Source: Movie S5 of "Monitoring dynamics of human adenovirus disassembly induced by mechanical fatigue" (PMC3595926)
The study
The authors adsorb single human adenovirus particles to mica in buffer and image each one over and over by atomic force microscopy (jumping mode, about 100 pN, below rupture force). The repeated loading is itself the mechanical stress. Mature (wild type) and immature (ts1 mutant) particles are compared.

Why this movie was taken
It follows one mature particle (human adenovirus type 5, Ad5GL vector). There is no fluorescence: the signal is surface height. The title card announces 3D rendered topography. The last frame is a time cumulative disruption map: darker grey means shell removed earlier; red, green and blue contours mark areas removed early, at medium times and late. The map appears to match Fig. 5a, whose whole greyscale spans 50 min; this match is inferred. Raw scans were 128 x 128 points over 300 x 300 nm, at 20 °C. Frame interval, any scale bar and the content between the frames seen are not certain.

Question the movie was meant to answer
Does the shape of a mature particle change under repeated scanning, and if so where, when and in what pattern?

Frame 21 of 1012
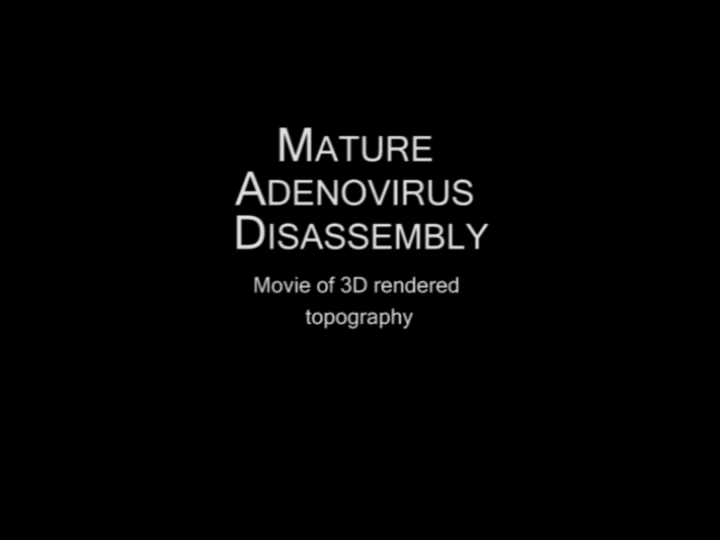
The system is one mature human adenovirus particle, a protein shell about 90 nm across that must survive between cells yet come apart in stages inside one. From other work, 240 hexon trimers form its twenty facets, and a penton, made of a pentameric penton base carrying a fibre, plugs each of the twelve vertices. Minor proteins such as IIIa, VI, VIII and IX cement the shell around a core of double-stranded DNA condensed by proteins VII, V and mu. During maturation the viral protease cleaves several precursors, which loosens the core and primes the shell. In infected cells, pentons are lost early, protein VI escapes to disrupt the endosome, and the remaining capsid carries the genome to the nuclear pore. Immature ts1 particles lack these cleavages and stay trapped in endosomes.

Here the particle sits on mica with no receptor or acid to trigger it, so repeated gentle tip loading supplies the stress. Each contact is below rupture force, and the test is whether fatigue opens the shell at its vertices first or elsewhere, and how damage then spreads. The title card identifies the particle as mature and announces its disassembly, but no virus is visible yet, so its starting integrity remains unknown.

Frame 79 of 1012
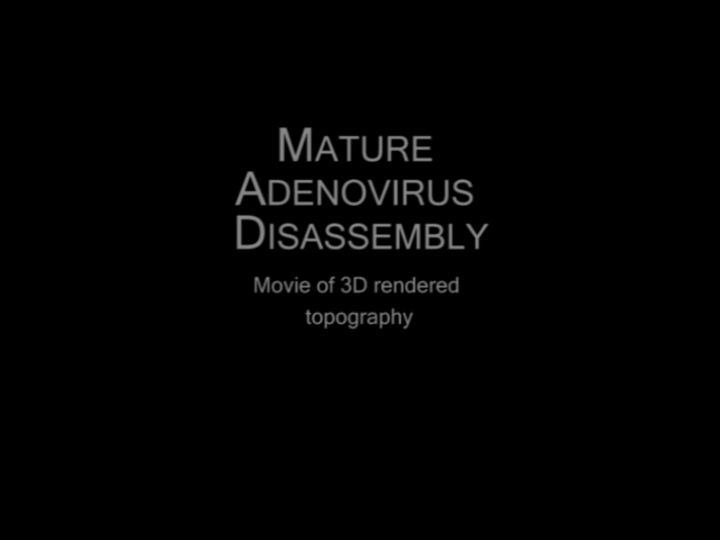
The virus has not yet come into view, so this interval says nothing about its shell: only the title card is fading, and no loading cycle or capsid change can be read from it. The particle's starting state therefore remains open.

That state matters for what follows. If all the visible vertices still carry their pentons in the first topography, any later gap there can be put down to fatigue. In a later study using the same kind of repeated imaging, every observable penton was present at the start (PMC10081844), so this is the likelier case. If adsorption had already dislodged one, the hexons around that vertex would start with fewer neighbours holding them and might be expected to loosen first. Because the tip reads height from above, it can report only on the upper part of the shell, and the facet pressed against the mica will stay hidden throughout.

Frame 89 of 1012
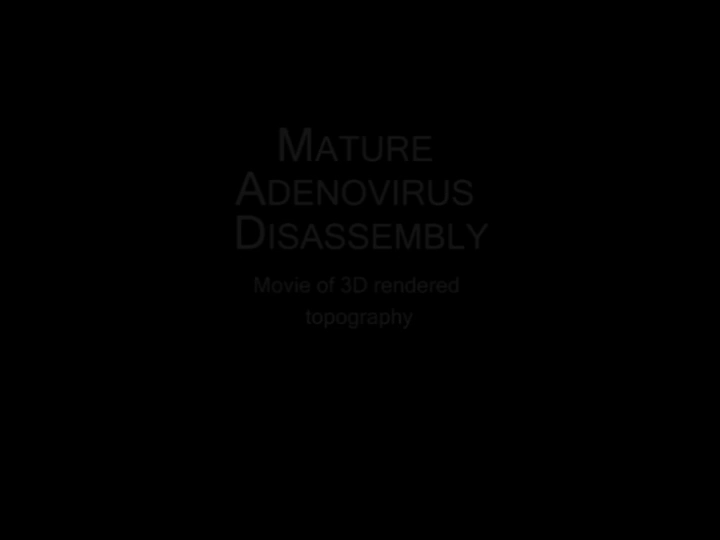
The virus is still unseen: the title card has almost faded out and no topography has replaced it, so the capsid's condition and any response to loading remain unknown.

One thing can be settled beforehand, which is how small a loss the topography could reveal. A raw scan places a point about every 2.3 nm, while a hexon trimer is roughly 9 to 10 nm wide, so about four points cross each capsomer. A missing penton or small cluster of hexons should therefore register as a pit on the upper shell, although the tip's width will probably blur the pit's edges and make it look shallower. Loss of a cement protein from the inner surface would not show directly; it could be inferred only if the hexons it holds later sink or detach.

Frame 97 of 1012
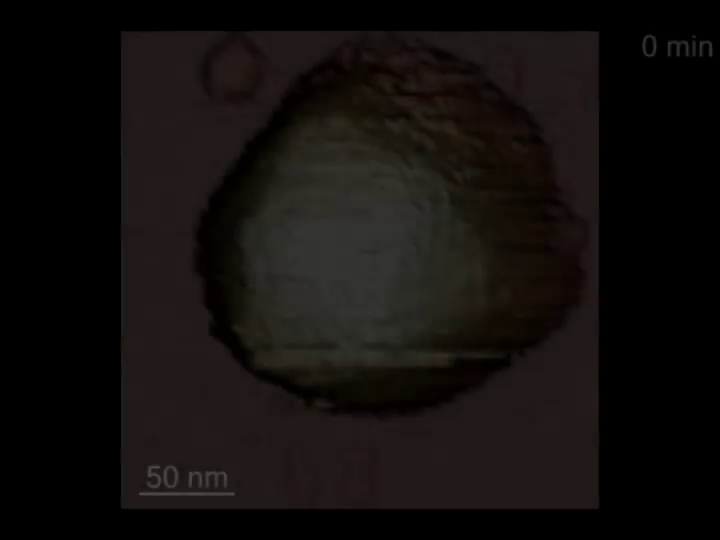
The mature particle is now in view at 0 min, still standing as one closed body, so this is the baseline before fatigue has built up. Its shell holds a broad, nearly level top with no obvious pit, as expected if an icosahedral facet faces upward and the core and cement proteins still support it. The picture is still fading in, though, so a single missing penton could be hidden and vertex integrity stays open.

By the scale bar the particle spans roughly 200 nm, over twice its true diameter. The tip's own width, added to steep flanks, probably explains part of this, but it would have to add about 100 nm, so the bar may also overstate size in this rendered view. Either is likelier than a flattened or swollen capsid. My earlier estimate of four points per capsomer applies best to the top, and losses on the sides will be poorly resolved.

The abrupt step along one scan line near the lower edge is more likely a tip slip or small particle shift than shell loss; only persistence in later scans would suggest damage.

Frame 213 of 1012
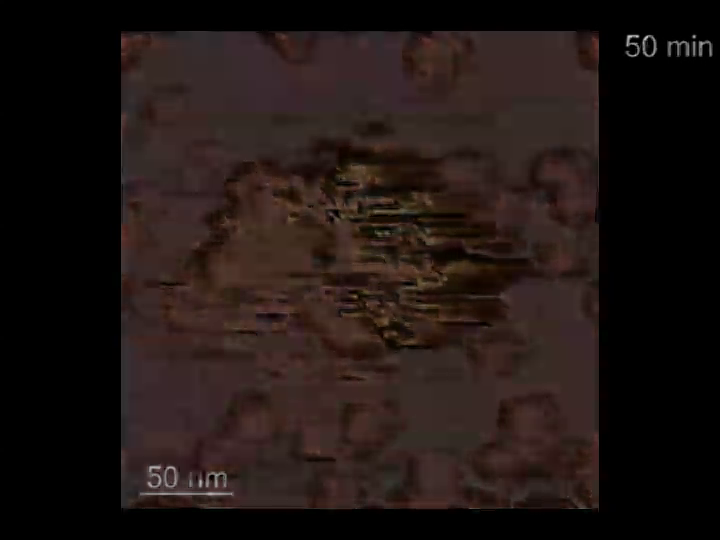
The mature capsid fails by local fatigue that then spreads. It looks closed at 3 min, but by 8 min a ragged notch marks one lower flank. By 14 to 20 min that side is eroding in bites, by 31 min a low shelf cuts in from it, and by 36 to 39 min roughly half the particle is a ledge beside a steep broken edge. The other half still stands high at 45 min, then drops quickly, leaving a low, ragged remnant by 48 to 50 min. Acceleration after a long lag is what one expects if hexons bordering a gap have fewer neighbours holding them. Whether the first gap was a lost penton cannot be told here, and sideways tip forces may have favoured that flank.

The smooth ledge is probably lower shell held to the mica, and the streaked remnant probably soft core or loose fragments the tip drags. Small bodies accumulate on the mica, probably shed capsomers or clusters, though at least one was there at 0 min. The step seen at 0 min did not persist as a gap, supporting a tip slip.

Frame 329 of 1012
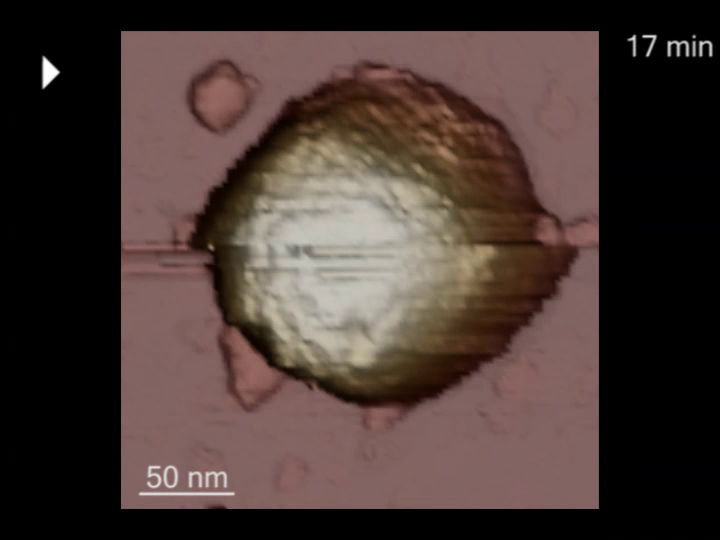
The replay shows the mature capsid opening at separate vertices before its wall gives way. By 8 min two sites are marked as released pentons: a ragged break low on one flank and a subtler pit at the edge of the upper plateau. By 14 min a third is marked across that plateau, and the flank break has grown into a missing bite with a low fragment beside it on the mica, the marked start of crumbling.

Losing a penton removes the neighbour that peripentonal hexons lean on. From other work, IIIa beneath each vertex ties these hexons in pairs and to the penton base (PMC3386624), so that joint probably slackens too. Crumbling therefore probably starts from the flank vertex, while the other two gaps have not yet visibly widened, perhaps because that flank bears more sideways force. The bands crossing both particle and mica are tip instability, not a crack. The 17 min view looks identical to 14 min, so it adds no new evidence.

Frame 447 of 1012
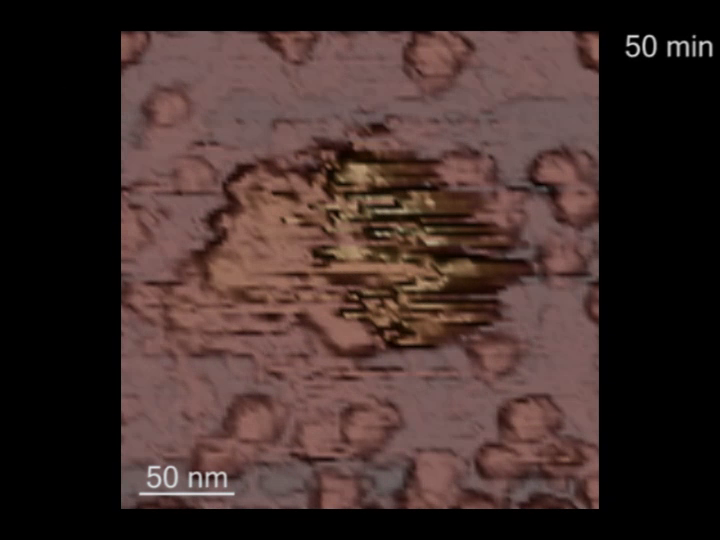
The capsid goes from losing single vertex plugs to losing whole stretches of wall. At 20 min another penton is marked as released, at the plateau's shoulder above the damaged flank. There a small lump set off by a groove sharpens by 22 min, perhaps loosened neighbouring capsomers. By 25 min it has merged into the marked crumbling edge, so damage at this vertex and the flank seems to have joined as the hexons between lost support.

The breach then deepens inward. By 31 min a trough cuts around the remaining high top, and by 39 min a low shelf replaces roughly half the particle behind a steep broken front. The straight-cut lower edge at 28 min is a torn scan, since that side is back by 31 min. The side opposite the break still stands at 45 min, then falls by 48 to 50 min to a ragged remnant. Pentons thus leave at scattered vertices but collapse spreads from one side.

Bodies multiplying on the mica, several already by 20 min, fit shed hexons or small clusters. With so little height left, the core has probably also escaped or spread, though DNA is not resolved.

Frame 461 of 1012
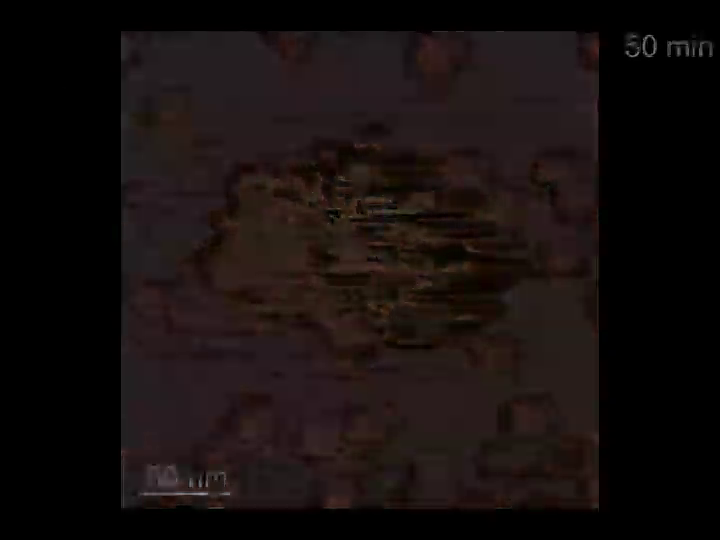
The virus did not change over this interval: the 50 min topography simply fades out, with the remnant's ragged margin and the bodies around it on the mica keeping their places. The recorded disassembly therefore ends with the shell collapsed but not cleared, since low material still marks where the particle stood.

This endpoint probably goes further than uncoating in a cell. There, from other work, a particle that has lost its pentons and some neighbouring hexons still carries its genome to the nuclear pore, where the rest of the capsid is broken up with help from motor proteins. The early scattered penton losses are thus the closer match to the natural pathway, while the later one-sided collapse shows what continued loading does to a shell already missing its vertices. Whether the DNA stays in the remnant or has spread over the mica cannot be told from height alone.

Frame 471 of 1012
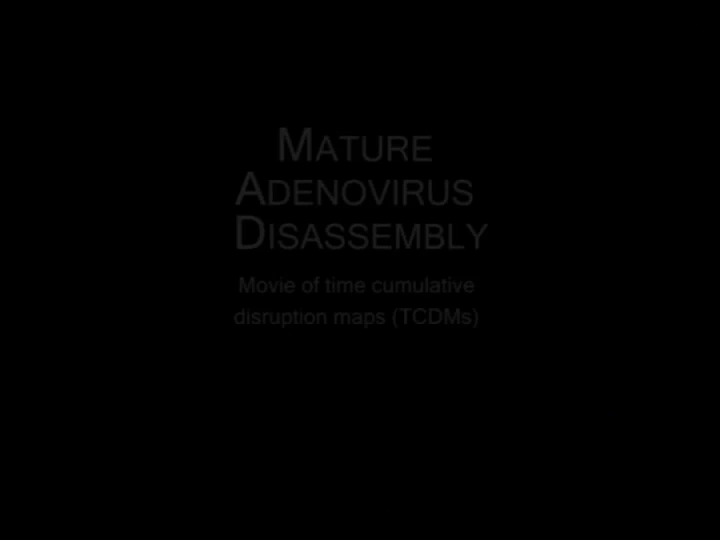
The virus is out of view and its shell shows no new change here: the topography has gone and a title card announces time cumulative disruption maps of the same mature particle's disassembly.

These maps should record when each part of the shell was lost, which tests the sequence proposed so far. If pentons fall out singly and weaken the hexons around them, the earliest losses should be small, separate patches at icosahedral vertices, roughly 50 nm apart around the upper facet. Later losses should then widen from those patches and join. If sideways tip force is the main driver, removal should instead sweep inward from one exposed flank whatever the vertex positions. The topography suggested both, with scattered penton loss followed by one-sided collapse.

A drop in height cannot by itself separate detached capsomers from wall that has sunk over a weakened core, so late, broad losses will probably be the least specific.

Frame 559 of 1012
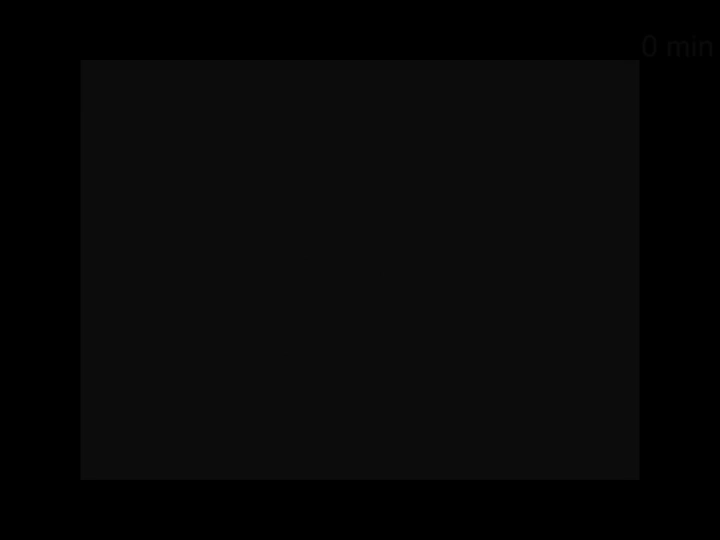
The capsid is back at the start of its loading history, and the cumulative map credits it with no lost shell: at 0 min the field is uniform, although the picture is still fading in and faint marks could be hidden. This is probably blank by construction, because the first scan would serve as the reference for later losses. If so, it does not show that every penton was present. A vertex already empty after adsorption would leave no early mark of its own, although hexons that later came away around it would still register.

What the map can test is the order of failure from here. The topography marked two penton losses by 8 min and a third by 14 min, so if those pits are real losses, small separate patches should appear at these vertices before the broad removal of the crumbling flank.

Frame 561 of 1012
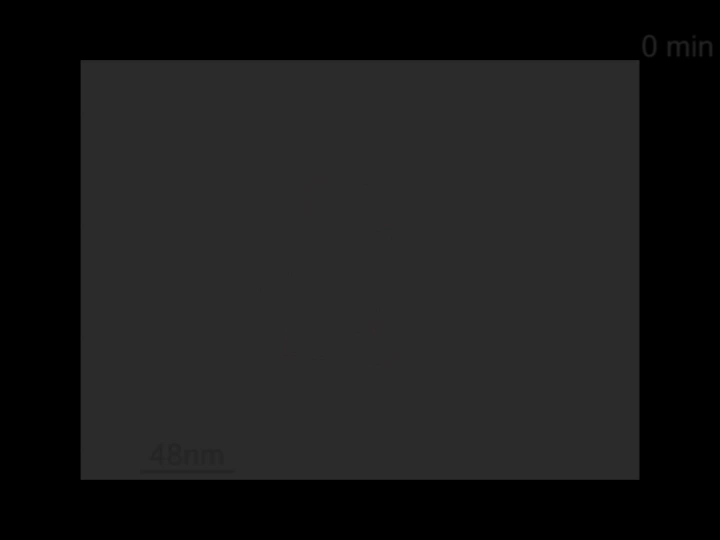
The capsid still shows no recorded loss at 0 min: the map is fading in, and no grey patch marks shell as removed. A few very faint specks appear instead. They lie thinly along a ring about 100 nm across by the 48 nm bar, near the shell's true size, so they more likely belong to a reference outline of the particle than to lost pentons.

The distinction matters for the biology. A released penton should appear as a compact patch about 10 to 15 nm wide at one vertex, and only after loading has begun, whereas an outline would come up everywhere at once before any stress. The specks look like the second case. If they join into straight edges, their corners will show where the pentons are expected to sit. For now the state of every vertex remains unrecorded, and the blank baseline stands.

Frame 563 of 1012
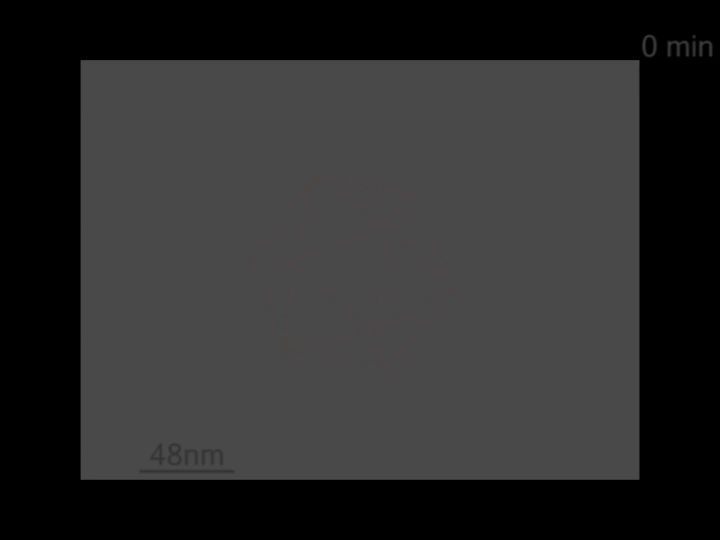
The capsid shows no recorded loss over this interval: the map is still fading in at 0 min, and no darker grey marks shell as removed. The faint specks have strengthened along straight, broken lines as the field brightens, which a drawn outline would do and a handful of lost pentons would not.

The lines span about 100 nm by the bar, close to the shell's true diameter, so the map is probably supplying the particle's expected shape before it records any damage. They say nothing yet about which pentons are present, and they date no release. Their use will come with the later maps: a loss that falls where lines meet would fit a penton, while one in the middle of a face or along an edge would fit hexons. The blank baseline remains the best reading, and whether pentons go first is still untested.

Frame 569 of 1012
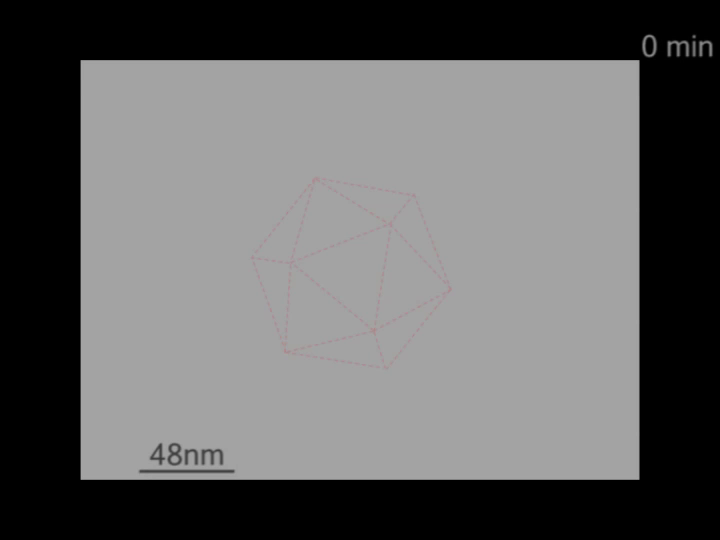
The capsid has still lost no recorded shell at 0 min. The map instead supplies its expected geometry: a dashed icosahedron resting on one facet, with the opposite facet facing the tip. That orientation fits the level plateau in the topography. Three pentons should sit at the corners of the upper facet and three more on the upper flanks. The three outer corners joined to only one upper-facet corner lie lower, where the tip would reach them poorly.

By the scale bar, facet edges are about 55 nm and the outline about 100 nm across, near the known shell size. The three upper pits marked as pentons in the topography lie nearly 90 nm apart by that view's own bar. A blunt tip widens flanks but should not move pits apart, so the topography's bar probably overstates size about 1.6-fold. Its 200 nm particle would then be nearer 125 nm, the true shell plus tip width.

Penton-first failure now predicts patches centred on these corners, with hexon loss spreading across facets later.

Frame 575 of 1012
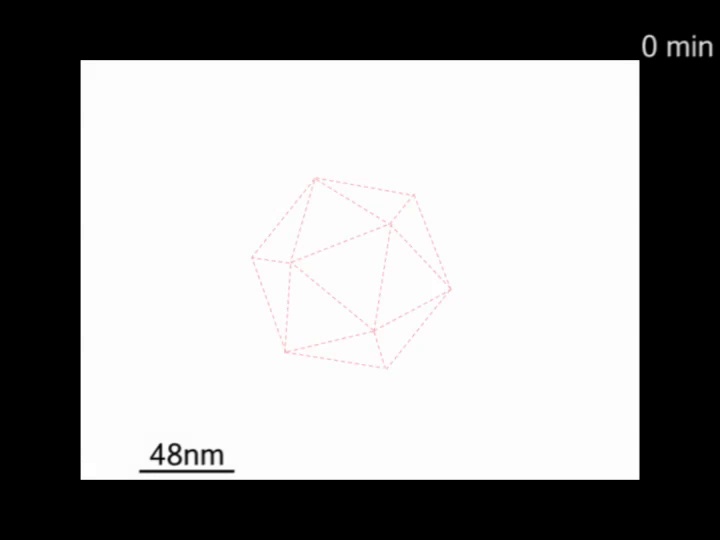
The capsid did not change over this interval. The map is now at full brightness, still at 0 min, and contains only the fitted icosahedron, with no grey patch inside it or around it. This settles the baseline: no shell counts as lost yet, and any grey that appears later records loss after the first scan. A penton already missing at adsorption would still go unmarked.

The model also suggests how exposed each penton is. For a regular icosahedron with 54 nm edges lying on a facet, the three upper-facet corners would sit about 80 nm above the mica, the three upper-flank corners about 50 nm, and the next three about 30 nm. The tip probably presses the upper pentons most directly and pushes the flank ones more sideways. Early loss at both levels would therefore point to weak vertices in general, rather than loading at one height alone.

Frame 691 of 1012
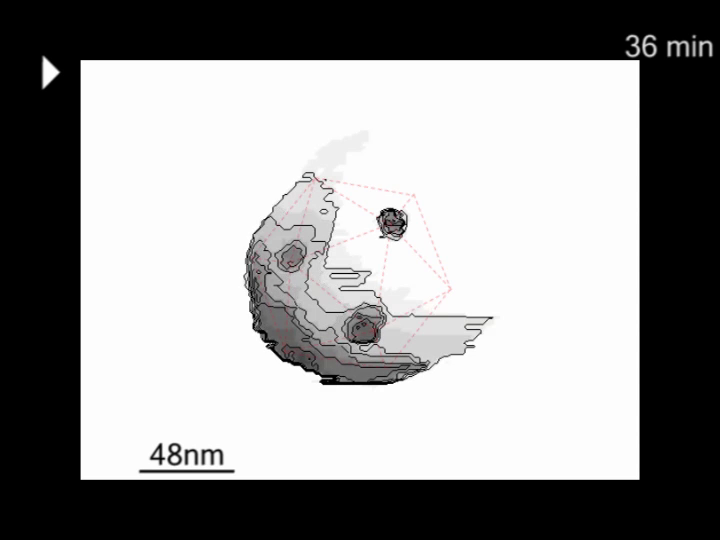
The mature capsid releases its vertex plugs one by one, then sheds wall from one side. The map records its first losses between 6 and 8 min, as separate patches at one upper-facet corner and one upper-flank corner. A second upper-facet corner follows between 14 and 17 min and the third between 17 and 20 min. Loss at both heights supports generally weak vertices, and patches about 13 to 15 nm wide when they appear fit a penton slightly widened by the tip or by loosened neighbours.

Hexon loss spreads both ways from the flank vertex as a crescent by 17 min and joins the two nearer upper-facet holes by about 25 min. Loss then accelerates, from about a quarter of the outline at 25 min to half by 31 min and 70% by 36 min. The far upper-facet hole is still isolated, so an empty vertex alone does not quickly trigger collapse; sideways tip force probably selects the flank. The straight-topped wedge added at 28 min matches the torn topography scan, so that part is not real loss. Other grey beyond the model probably reflects tip broadening or dragged debris.

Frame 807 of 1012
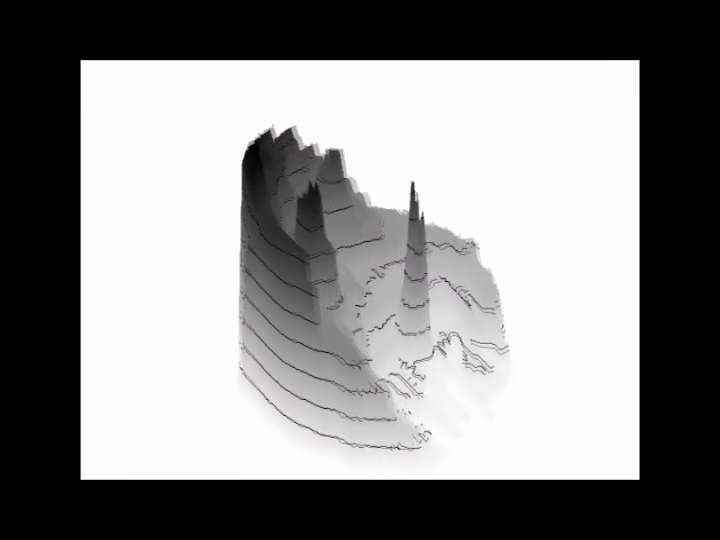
The mature capsid ends its record by losing shell across the middle and then the far side, as the collapse front finally reaches the hole left by the far upper-facet penton. That hole is still separate at 39 min; the front touches it by 42 min and partly surrounds it by 50 min. The far facets carry only pale streaks at 50 min because they went last, and pale means recent. Together with the topography, where this side stands at 45 min and is low by 48 to 50 min, they record a late, fast fall rather than wall that survived. By then almost the whole outline is marked.

After 50 min nothing more happens to the virus; the map is turned into relief, where height apparently shows how early shell was lost. The far penton stands as a narrow, steep pillar: it left well before its neighbouring hexons, which held for a long time. The flank forms a tall ridge sloping inward, recording a front that spread from it, fastest where the slope is gentle. Peripentonal hexons therefore seem to need an adjoining broken wall, as well as a lost penton, before they give way.

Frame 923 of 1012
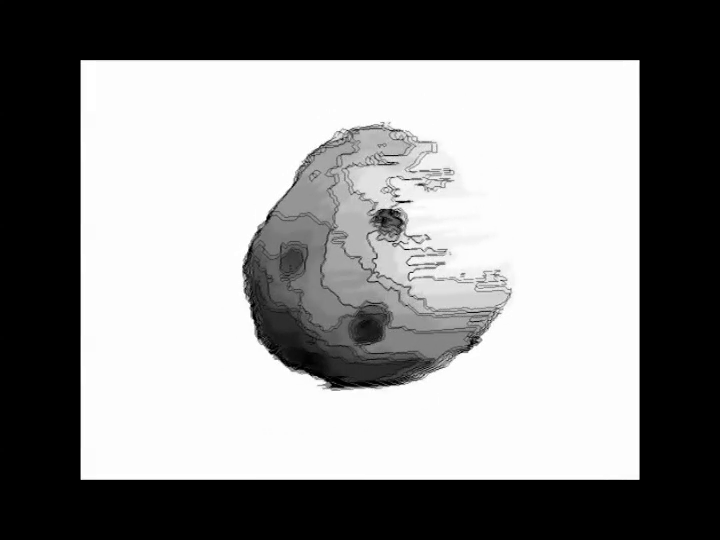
The mature capsid undergoes no new loss here: its completed damage record is only turned until it is seen from above. That view strengthens the penton reading. Three compact pits sit at the corners of an almost equilateral triangle, as three pentons around one upper facet should, whereas random wear would have little reason to produce this spacing. The earliest broad loss lies outside one edge of that triangle, about where an upper-flank vertex is expected, and it has merged into a crescent with no separate pit left.

The relief also separates penton release from hexon loss. The two pits nearer the crescent stand less far above their surroundings than the far one: most of the wall around them followed within roughly 10 to 20 min, against about 30 min around the far pit. Proximity to the advancing break thus seems to matter more than time since penton loss. The far pillar broadens only a little toward its later base, from about 14 to 18 nm, so its neighbours largely held, and tip blur may account for some of that widening. Late losses streaked along scan lines remain least certain.

